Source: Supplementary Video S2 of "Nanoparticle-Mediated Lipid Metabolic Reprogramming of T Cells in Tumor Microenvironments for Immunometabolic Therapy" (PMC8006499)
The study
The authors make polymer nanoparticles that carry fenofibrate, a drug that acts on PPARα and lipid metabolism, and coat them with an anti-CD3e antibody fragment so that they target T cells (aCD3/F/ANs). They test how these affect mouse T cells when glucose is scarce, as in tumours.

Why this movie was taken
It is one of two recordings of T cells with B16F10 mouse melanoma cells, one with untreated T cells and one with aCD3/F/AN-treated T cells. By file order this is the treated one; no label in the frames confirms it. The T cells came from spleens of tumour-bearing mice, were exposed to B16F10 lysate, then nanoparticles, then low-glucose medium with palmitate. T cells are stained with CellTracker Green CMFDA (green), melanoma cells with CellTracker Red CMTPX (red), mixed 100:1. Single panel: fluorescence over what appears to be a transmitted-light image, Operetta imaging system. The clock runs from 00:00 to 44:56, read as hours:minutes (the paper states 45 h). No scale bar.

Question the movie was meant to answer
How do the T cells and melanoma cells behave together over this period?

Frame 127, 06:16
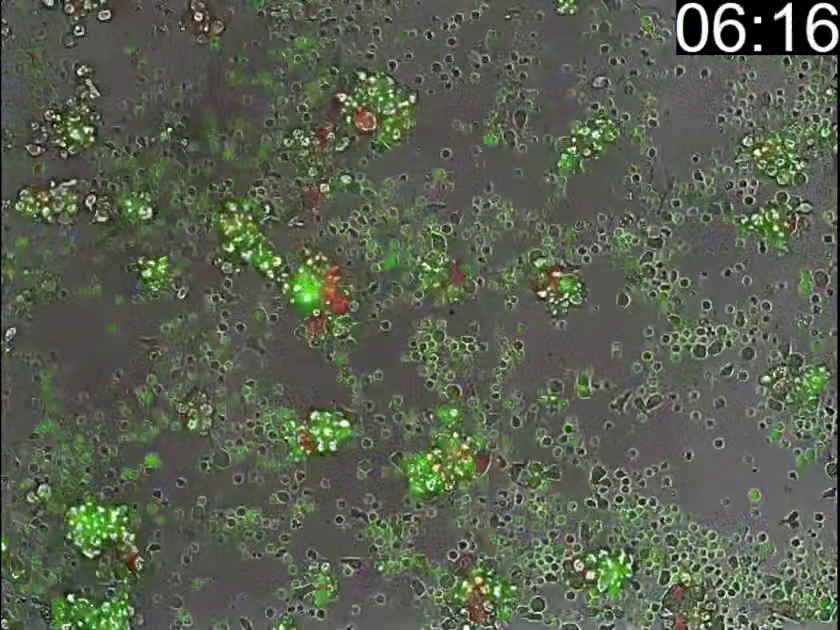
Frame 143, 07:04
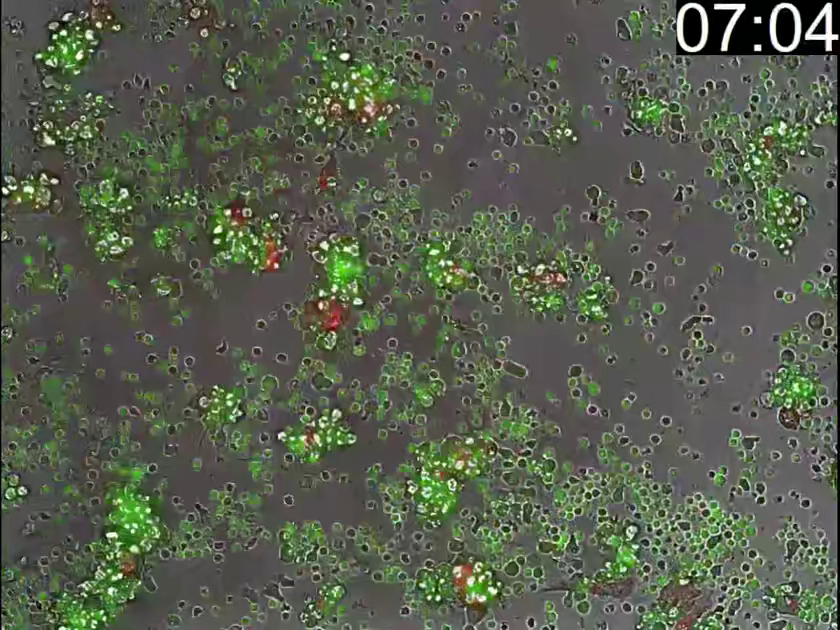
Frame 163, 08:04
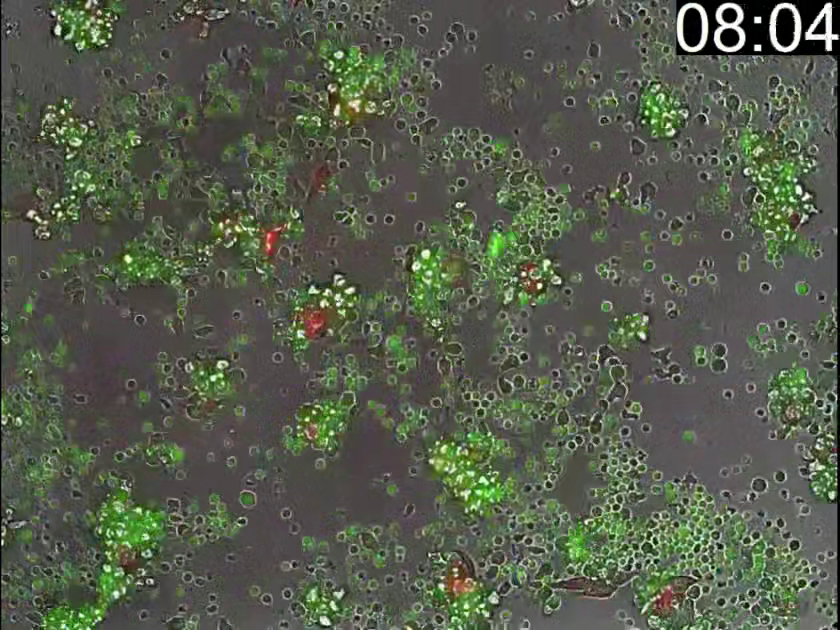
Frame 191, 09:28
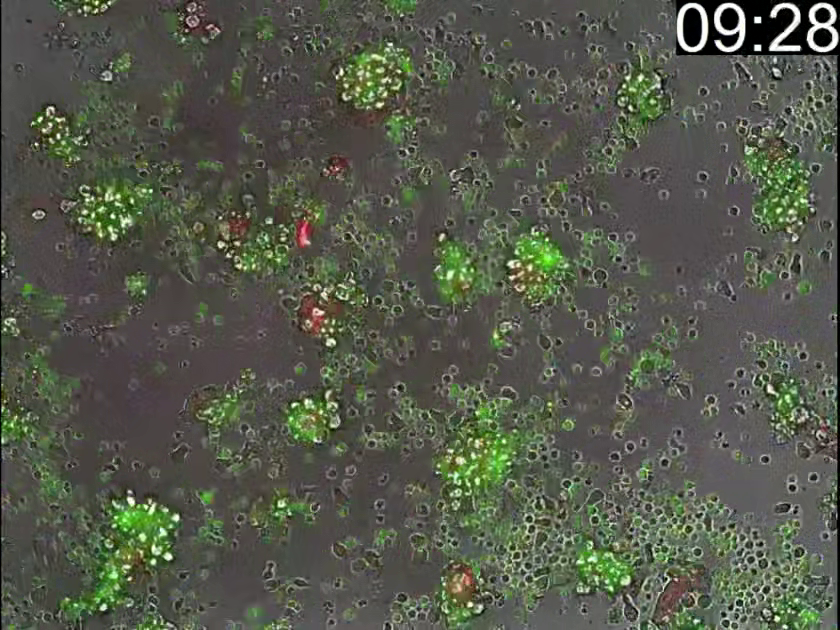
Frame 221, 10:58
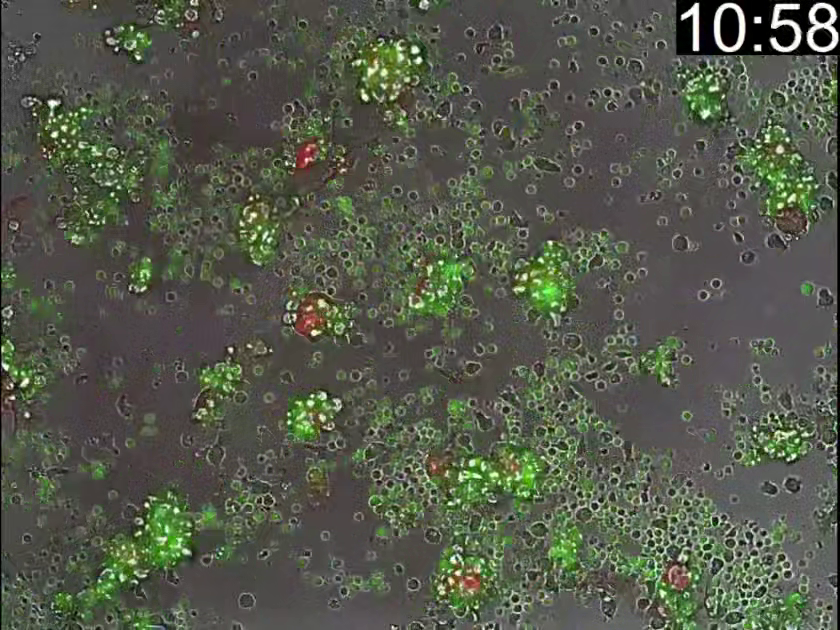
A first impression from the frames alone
One smooth, very CMFDA-bright patch appears to stay coherent for about 38 hours and turns with its aggregate. Seen: a bright, smooth CMFDA patch is at one side of the central aggregate at 06:16, leaves with the clump by 07:40, sits in the aggregate right of centre by 08:58, and appears in nearly every later close-up of it. As this mass turns and fuses (38:26 to 42:20), the patch appears to move from its lower end to its side and then its top. Inference: if it is one cell group, the core is solid-like and mixes little, although the surface remodels and whole masses fuse. This qualifies a simple liquid-droplet picture. The group might also hold dye unusually well through low division, low export or death. Overlap in a thick region could imitate a persistent patch.

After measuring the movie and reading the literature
Bright patch turned with one T cell clump
In one clump of T cells and melanoma cells, a brightly dyed region was carried round by about 160 degrees in one late turn and kept its place over an hour or two, but it could not be followed as the same group of cells for 38 hours.

The claim of one coherent patch for 38 hours is not established. In T cell clumps formed around melanoma cells, a bright green region can be followed well early and again late, but not securely between.

Early, a smooth lump lies beside the central melanoma cell, leaves with its clump, passes a neighbouring aggregate and joins a third. In 41 of 41 images from frame 53 to 191 no nearby rival reaches 90% of its brightness. Between about 14 and 20 h it divides into similar maxima, and rivals remain common until 40 h. Near 37-38 h the whole clump leaves focus and reshapes.

I then tested whether the rest of the clump predicts where the patch goes, with the patch masked. After about 26 h it does in 13 of 14 pairs one hour apart, 10 of 14 at two hours and only 5 of 14 at four hours; random angles give 9-14%. Simple motion with the clump centre, without rotation, gives 12, 6 and 4 of 14, so most pairs say little about rotation. From frame 285 to 399 prediction succeeded in 0 of 21 pairs and from 195 to 281 in 3 of 19, although the clump was then too small for a reliable registration.

One event does discriminate. Between 39:45 and 42:20 the clump turned about 160 degrees. The patch moved 134 px and was found 3 px from its predicted position. This is one turn in one aggregate. It excludes a fixed light or focus artefact, but a thick lobe would turn in the same way.

The supported reading is slow rearrangement over one to two hours in late aggregates. A solid core is not shown: prediction decays with time, as slow flow would produce, though worsening registration may contribute. I put the same-cells reading at 30%. Special dye retention is untested and weakly supported: the patch has about the same lead over the next aggregate at frames 127 and 849, but a larger one at 903.

The patch is not unusual. Peaks in four other aggregates passed the same two-hour test in 26 of 46 pairs. The untreated movie has no comparable aggregate, so no treatment effect can be claimed.

The paper shows the aggregates in Fig. 7g but discusses killing only. The nearest work opened compares mixing and immotile ovarian spheroids; T cell clustering and swarming are known. What remains is a single descriptive example needing two-colour confocal stacks.

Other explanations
1. Thick lobe or overlap rather than special cells. For: projection; smooth patch; other aggregates have comparable peaks (frame 127: 106 against 96; 849: 54 against 49) and similar persistence (26 of 46). Against: often off-centre. A lobe turning with the clump fits the turn too. 35%.
2. Patch replaced by other bright cells at least once. For: splitting, frequent rivals, 0 of 21 predictions at frames 285-399, long-lag misses. Against: there is a bright off-centre region before and after each gap, and red lies on the opposite side before and after gap 2 by eye. 60%.
3. Slow viscous flow instead of a solid core. For: hits fall 13 to 10 to 5 of 14 from 1 to 4 h. Against: the registration also worsens with time, so decay may be technical. 60%, compatible with the best explanation.
4. Special dye retention. For: at frame 903 the patch is 51 against 36 for the next aggregate, and the ratio to the brightest 3% of area rises 2.4 to 3.9. Against: about equal lead (1.1) at frames 127 and 849; the 3% reference dims as single cells fade. Not tested by a marker. 15%.
5. Duplicate, focus or tracker artefact explains the late turn. Duplicates removed, patch masked from registration. Under 5%.
These are not exclusive.

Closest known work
Nearest: PMC8358442 (opened at keywords): two-colour ovarian cancer spheroids either permit intercellular movement and coalescence or have immotile cells and do not coalesce. Same question of mixing in aggregates; differs in cell type, controlled labels and confocal imaging. Left as new: only one descriptive example, in a T cell and melanoma aggregate.
PMC7387529 (opened at keywords): spheroid fusion departs from the liquid-drop model. Same physical question; stem and epithelial cells, not T cells.
PMC6143661 (opened at keywords): LFA-1/ICAM-1 T cell clusters in vitro and in melanoma. Same kind of clusters; no internal mixing in passages read.
PMC7669268 (opened at keywords): CTL swarming by CCL3/CCL4. Same accumulation; about 3 h imaging, no internal mixing in passages read.
PMC8491951 (not opened, abstract): motion in cohesive groups of crawling cells.

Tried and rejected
Nearest-peak linker at 40 px stopped after 4 images. Viterbi tracking prefers bright maxima, so its unbroken path is not proof. An 18 px decoy test lost both the patch and decoys, uninformative. Red-green polarity fails at gap 2 and after 42 h. Dye retention relative to dim cells rejected because the reference changes. The systematic lag test removed my earlier claims of slow mixing over 2-5 h and of one dominant patch after gap 1.

